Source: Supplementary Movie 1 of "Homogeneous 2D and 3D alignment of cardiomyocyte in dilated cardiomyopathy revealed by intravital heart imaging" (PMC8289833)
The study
The authors use two-photon microscopy of the exposed heart in living, anaesthetised mice to measure how cardiomyocytes are oriented within and between layers, and compare control mice with a mouse model of dilated cardiomyopathy.

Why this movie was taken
It belongs to the description of the imaging method. The heart is that of a control mT/mG reporter mouse (8 weeks old, male), ventilated, with the chest opened and the heart held by a gentle-suction stabiliser under a 25x water immersion objective. Red is membrane-targeted tdTomato, used to mark cardiomyocyte borders. Single panel. The caption says it was acquired at 30 frames/s; the methods give 1.875 frames/s for three-colour images, so the real timing of the file is unsure. No clock or scale bar is visible in the frames supplied. The depth is not stated, nor whether the focal plane is kept constant.

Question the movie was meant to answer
What can be seen of cardiomyocyte outlines in a beating heart with this set-up, and how does the tissue in the field move?

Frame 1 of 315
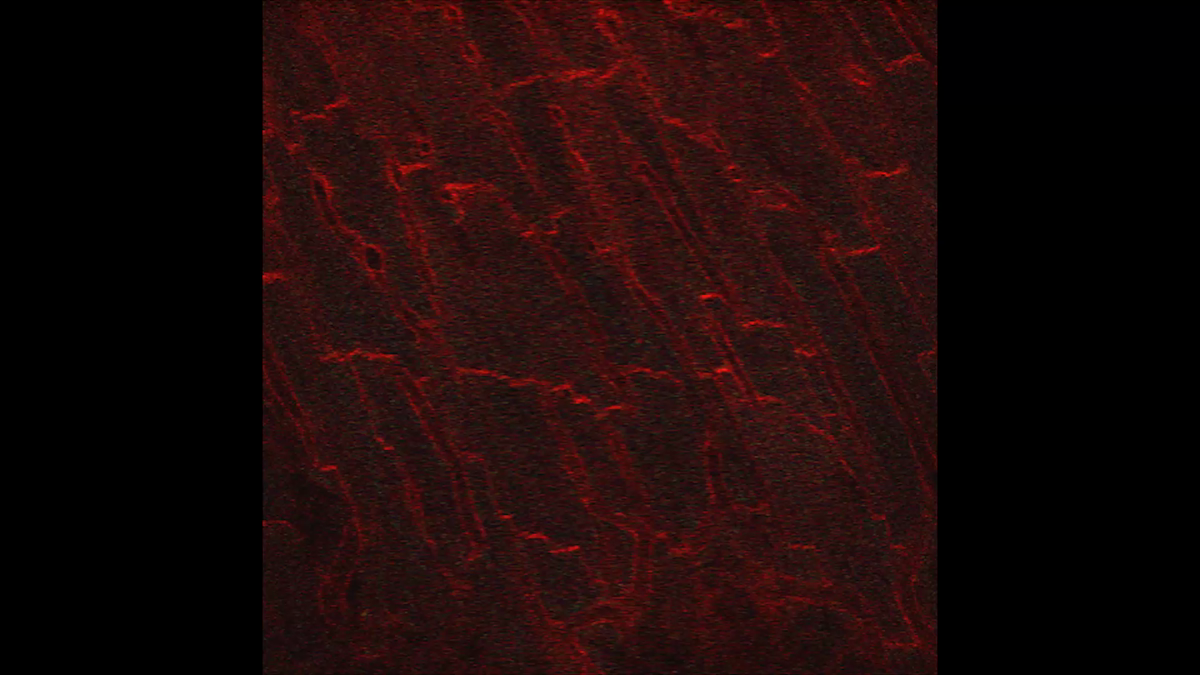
This is the wall of a living mouse ventricle, where rod-shaped cardiomyocytes lie side by side and join end to end, so that electrical excitation and force pass from cell to cell. In each beat, calcium release makes the sarcomeres shorten along the cell's long axis, the cells thicken, and the wall deforms before relaxing. The mT/mG reporter puts tdTomato in the membranes of essentially all cell types, so it outlines capillary endothelium as well as myocytes. The movie tests whether these borders stay readable while the heart beats, and how the tissue moves under the stabiliser.

Here the myocytes share one prevailing direction, their lateral membranes forming long, nearly parallel lines around dim interiors. Short, bright, often stepped bars cross that axis and are probably intercalated discs, where two folded membranes meet and concentrate the label. Some closely paired lines with a dark core are probably capillaries, and so are two small oval rings strung along one such pair, though adjoining myocyte membranes could also make paired lines.

The borders are continuous, so the myocytes can be followed even with the heart held by gentle suction alone. How far the wall moved during this scan cannot be judged from one image, because a smooth slide would tilt and stretch all the cells together and still leave them parallel. One frame cannot establish the phase of the beat.

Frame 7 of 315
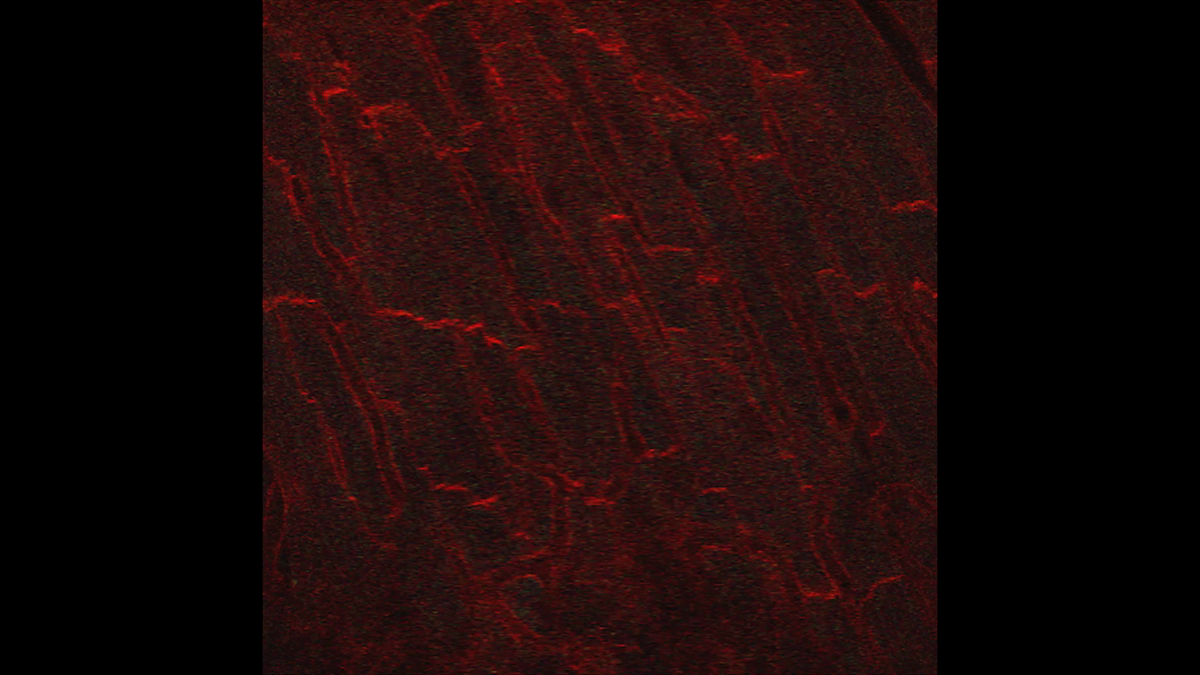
The ventricular wall is sliding under the stabiliser, carrying its myocytes as a connected sheet. The same discs and capillary-like branches can be followed as they shift toward the upper left by about a sixth of the field, oblique to the cells' long axis, and the cells keep their neighbours. The wall arrives in two steps separated by identical images, so the pauses come from repeated frames rather than from tissue at rest.

The slide is not uniform. In the first step the lower discs lead sideways and the upper ones lag; in the second the upper discs overtake, so spacing along the myocytes ends about six percent longer. That could be stretch as the wall relaxes or is pulled, but movement during a line-by-line scan would also distort spacing, so I would not read it as sarcomere lengthening.

The oval, probably capillary, ring becomes narrower, which suggests a slight change in depth or local deformation. Contraction, ventilation or drift could drive the slide; three positions cannot separate them. Restraint is therefore partial, yet the borders stay readable.

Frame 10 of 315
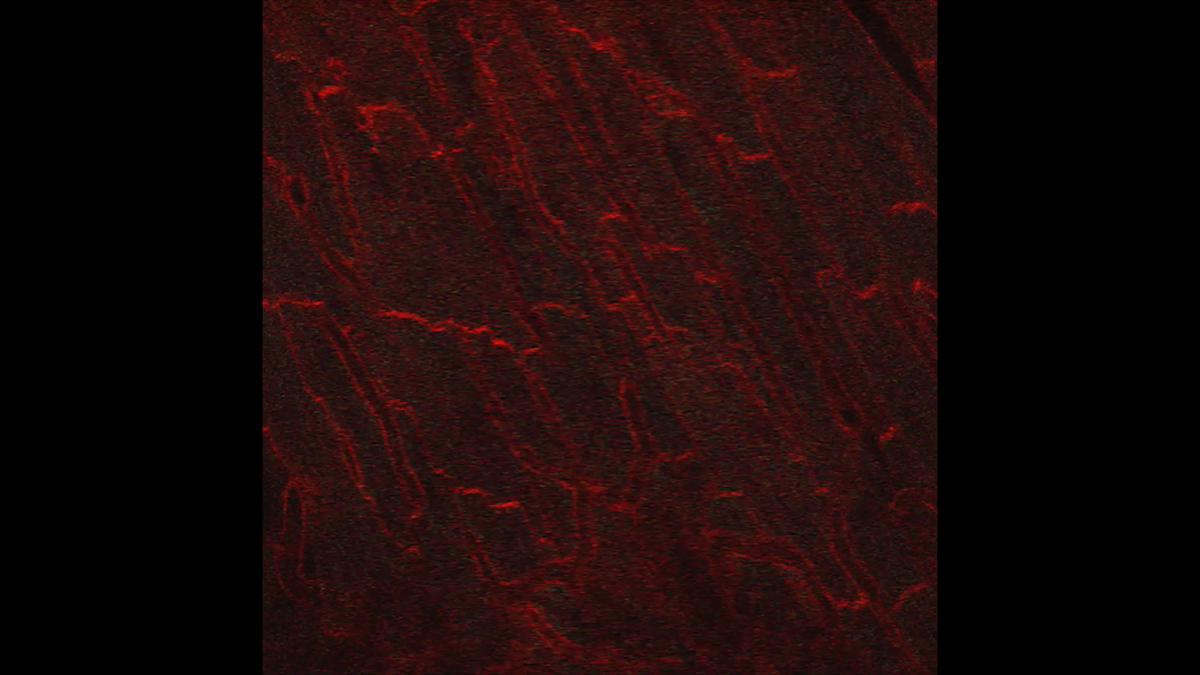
The wall no longer slides in one direction. Discs near the top of the field still shift left by about their own half-length or less, those around the upper-middle stay put, and those lower down move right, increasingly so toward the bottom. The myocytes therefore lean further over, yet neighbours stay attached and the discs remain continuous.

Rigid rotation would also raise one side and lower the other, and discs across a row show little of that. Either the wall is shearing, or it moved sideways while the scan passed down it. Because the shift grows along the scan's likely direction, I favour the second, which also strengthens the doubt about the earlier apparent stretch.

The oval, probably capillary, ring widens again, so its narrowing was reversible and not a lasting collapse. Lower down, vessel-like loops become clearer, probably because slightly different depths now lie in focus. Contraction, relaxation or ventilation could each drive this; no beat phase is assignable.

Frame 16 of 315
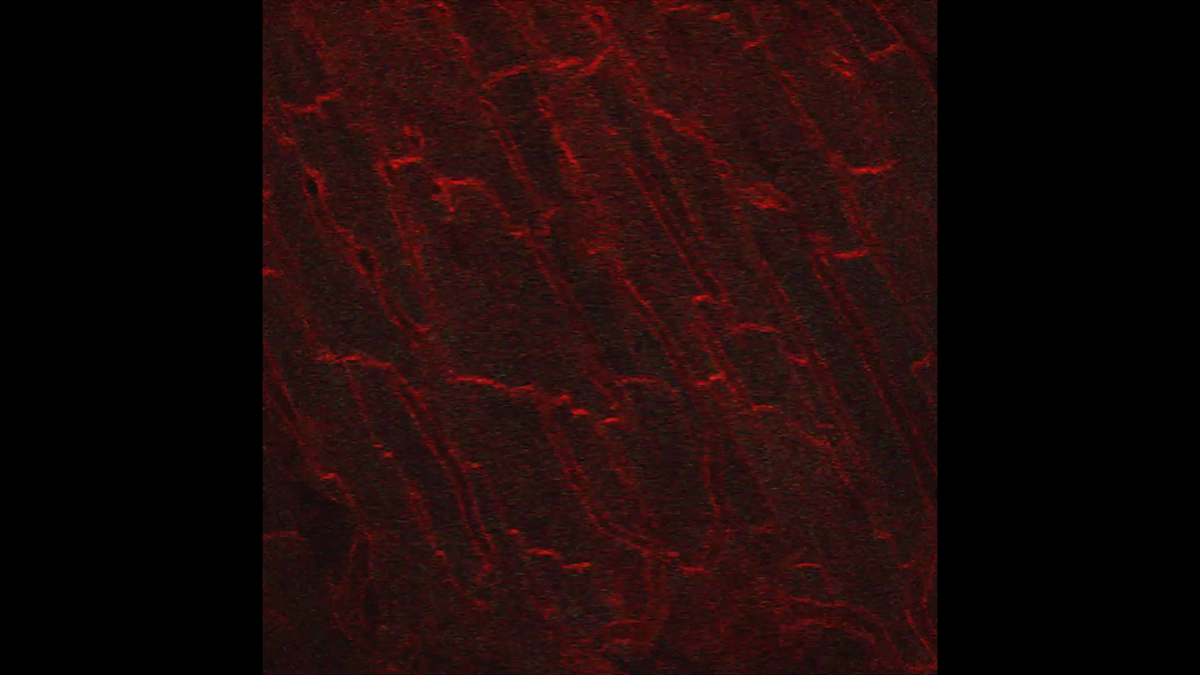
The wall has reversed its slide, and the myocytes ride back toward the lower right as one attached sheet. This makes a cyclic driver, heartbeat or ventilator breath, more likely than steady drift. The return slows: low in the field, discs cover most of their distance in the first new image and much less in the next, while those near the top still move about twice as far in that second step.

Disc spacing along the myocytes grows a little further in the first step and then shrinks by about five percent in the second, for a net loss of about two percent, while their lean ends almost unchanged. Contraction could shorten the spacing, but a wall that slows while the scan passes down it would do the same, so I would not call this systole.

The second oval ring along the same paired lines, carried out of view by the slide, returns from the edge. Two rings on one pair of lines support a capillary, with the ovals perhaps being lumen or unlabelled endothelial or pericyte nuclei. Lower loops fade, probably through slight depth change, yet the discs remain traceable.

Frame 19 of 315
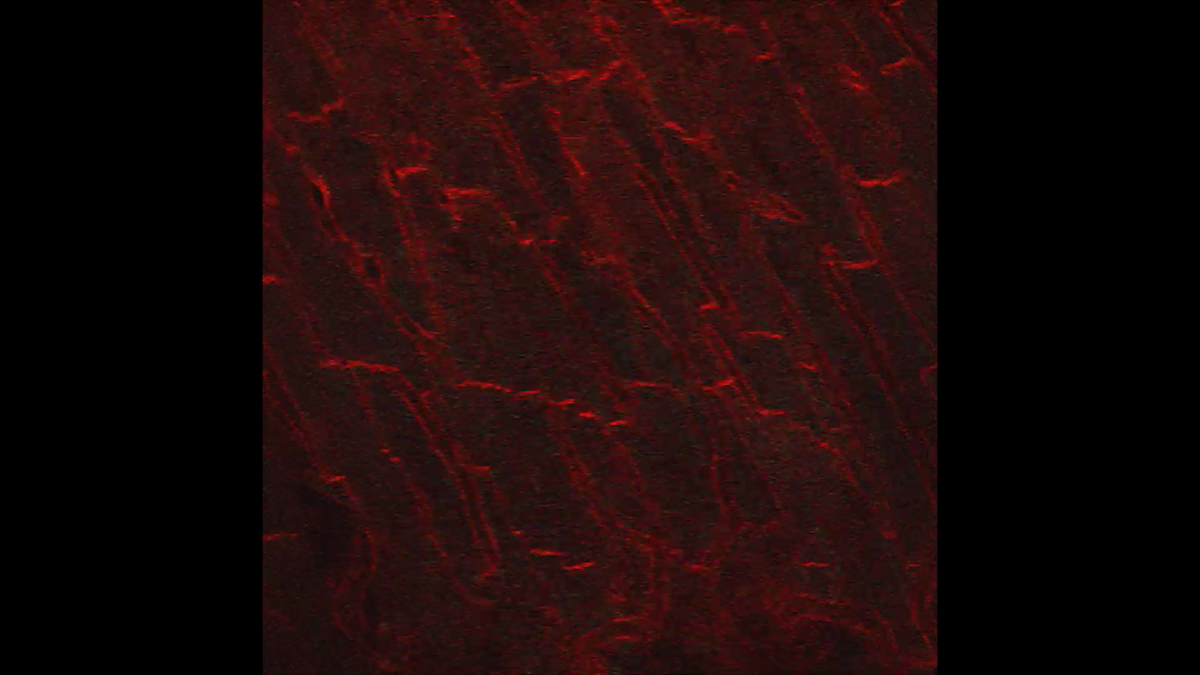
The wall is still settling back along the return path, but it has almost stopped. Discs in the upper field move down by roughly their own thickness, those midway by about half as much, and those near the bottom hardly at all, while most also drift slightly right. Disc spacing along the myocytes therefore shrinks by another two percent or so, without clear widening across the cells. Contraction should thicken them as they shorten, but such a small change could be missed; a wall coming to rest during a top-to-bottom scan explains the gradient more simply.

The tissue probably also shifted a little in depth. A diffuse patch of membrane in the upper right resolves into a narrow loop, and vessel-like curves return near the bottom as others fade, while both ovals along the probable capillary keep about the same size. The main discs stay identifiable throughout, so the myocytes keep their junctions and order. Heartbeat and ventilation remain inseparable without reliable timing.

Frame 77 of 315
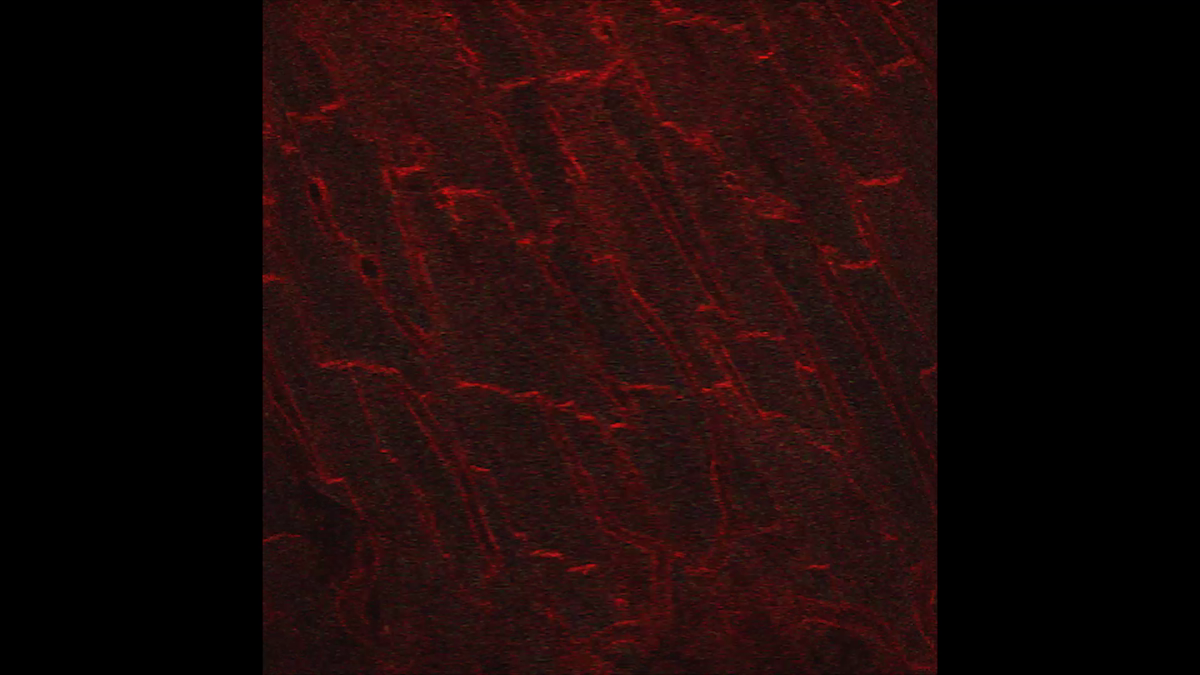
The ventricular wall is cycling around a stable resting place rather than creeping under the stabiliser. It slides toward the upper left by over a tenth of the field and returns three times, and the same intercalated discs end within about a disc's thickness of where they were. Disc spacing along the myocytes shows no clear net change, so the earlier stretch and shortening left no lasting deformation. Neighbours and the stepped disc chain midway down persist.

One cycle takes about 19 file frames, but each image is held for three, so it spans only six or so separate scans. The lower tissue is always caught later in the motion than the upper, by an amount that makes one scan last about 0.15 of a cycle. If the stated 30 frames/s is the scanning rate, the cycle is about 0.21 s, near 280 per minute. That fits an anaesthetised mouse's heartbeat, about 5 per second in a similar preparation ventilated at 95 per minute (PMC6079295). The heartbeat is thus the likelier driver. If 30 frames/s is only the playback rate and playback is real time, it would be about 94 per minute and fit ventilation instead.

The capillary's lower oval is rounder, small membrane rings sharpen and the upper-right loop blurs, suggesting an imperfect return in depth or a momentary local deformation; actual vessel widening cannot be inferred.

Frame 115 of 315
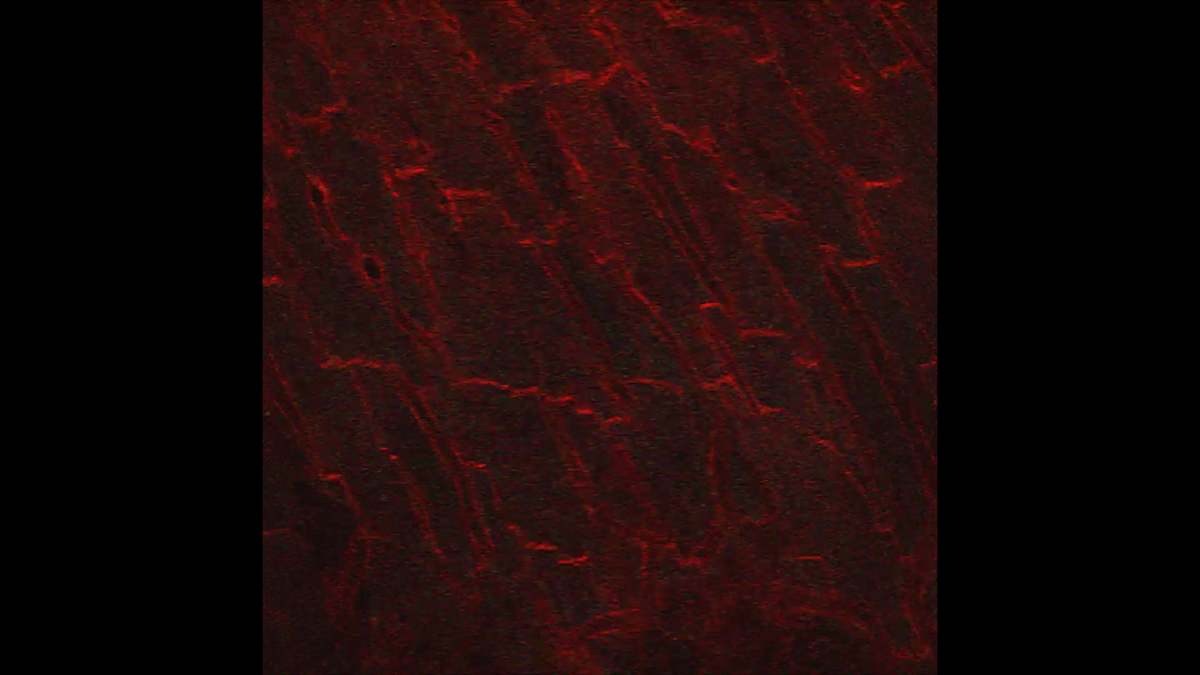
The ventricular wall keeps returning to the same place, and the myocytes show no lasting rearrangement. The upper discs and the stepped chain midway down come back almost exactly, with the same neighbours. The lowest discs sit about a disc's thickness higher and slightly left, so spacing along the cells is about three percent shorter. The next excursion has probably begun by the time the scan reaches the bottom, which explains this better than lasting shortening.

Two more excursions repeat the earlier ones: up and left by over a tenth of the field, little movement near the turning point, then back, each in about 19 file frames or just over six separate scans. No faster rhythm is seen within them. If scans came at 30 per second, that slide is itself the beat, and no faster one should be expected; without an ECG this remains an inference from timing.

Both ovals of the probable capillary persist, while some small rings and lower vessel-like curves fade and one disc sharpens, consistent with a slight depth difference, not vessel remodelling.

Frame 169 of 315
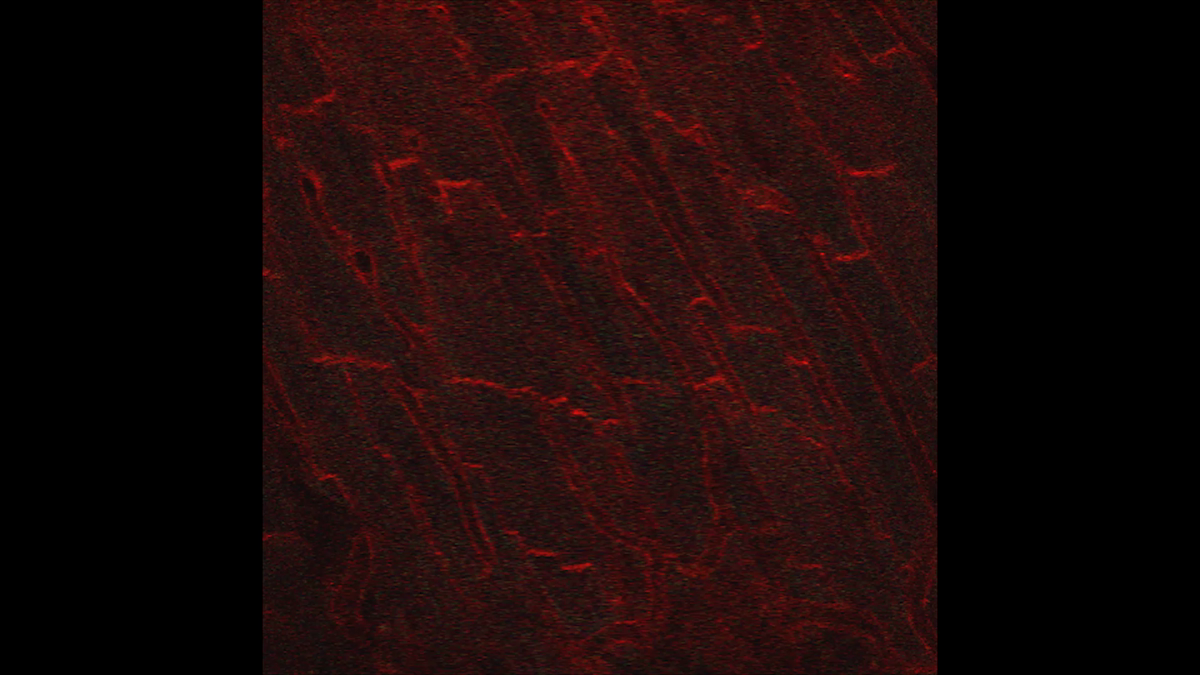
The ventricular wall still cycles around the same resting place, and the myocytes keep their order. Every main disc and the stepped chain reappear with the same neighbours. Upper discs sit higher and to the left, while the lowest sit slightly lower, so spacing along the cells is about five percent longer. This reverses the small shortening in the last note, arguing against lasting shortening. It fits a wall still finishing its down-and-right return during the scan better than stretched sarcomeres.

The latest cycles again take about 19 file frames each. The wall lingers near rest, creeping slowly down and right, swings out by over a tenth of the field, turns and comes back, slowing at the end. At 30 scans per second that slow phase would match diastolic filling between beats, but a ventilator's end-expiratory pause could look similar if the scans were slower.

Both capillary ovals persist. A small ring sharpens among the upper myocytes and looped, probably vascular, profiles clear lower down, while other rings fade. This is probably a slightly different depth, not remodelling.

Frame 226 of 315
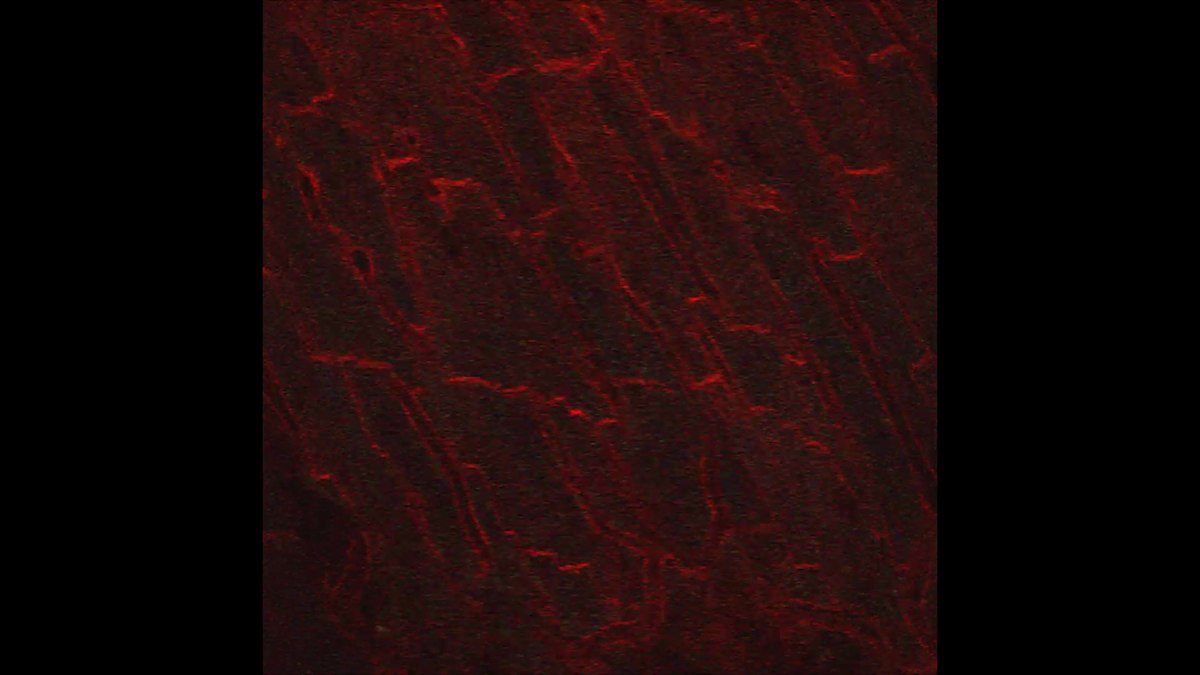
The ventricular wall comes back to the same place again, with its myocytes in the same order. The upper discs, the stepped chain and the lowest discs all return to within about a disc's thickness, and spacing along the cells stays the same as in the last note. The two frames are almost exactly three 19-frame cycles apart, so the same spacing is expected if it depends on phase. The shortening and lengthening seen before therefore probably came from sampling different phases, mostly through scan distortion; a small cyclic strain could add to it.

The cycles are not identical. At the far turning point the wall goes one to two percent of the field further left on one excursion than on the excursions before and after it. A slower rhythm of roughly two beats, riding on the main one, would do this. The ventilator breath is a natural candidate, which would leave the main cycle to the heart, but a beat-to-beat alternation in contraction is also possible.

The upper capillary oval continues into a narrow dark core along the same paired lines, favouring a lumen over a nucleus. One curved disc looks like a short bar, and some rings appear while others fade, probably from slightly different depth.

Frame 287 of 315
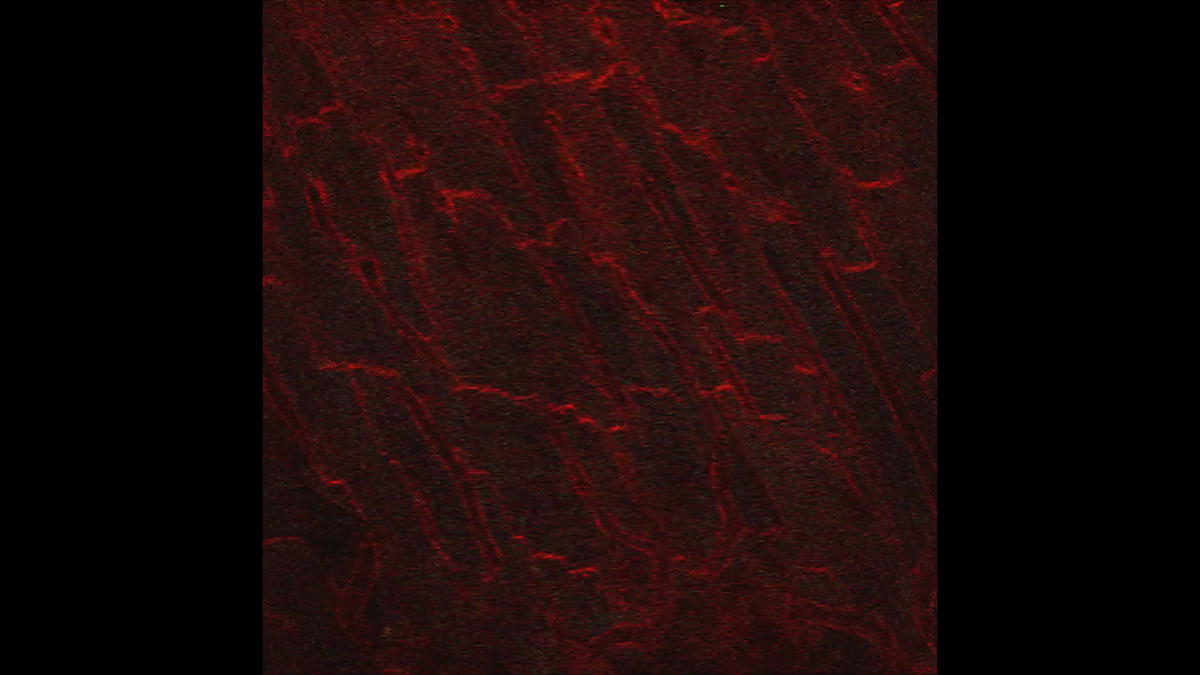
The ventricular wall is still cycling around the same rest position, its myocytes in unchanged order. Every main disc and the stepped chain persist with the same neighbours. The upper discs lie down and right of where they were, the lowest shift less, and spacing along the cells is one to two percent shorter. This moment falls about three file frames, or one scan, later in the cycle, so the shortening fits a wall further along its return. It supports a phase effect over lasting strain, but does not exclude a small cyclic strain.

The cycle is asymmetric: the wall creeps near rest, swings out in about six file frames, lingers, then takes about ten to return, fast at first and slowing at the end. A brisk shift in systole, a short hold, fast relaxation and slow filling would look like this, and so would brisk inflation with passive deflation. The shape alone cannot choose; the timing of the scans favours the beat.

The probable capillary persists. Its lower oval keeps about the same outline as one cycle earlier, though its core is less dark. That suggests slightly different depth; constriction cannot be inferred.

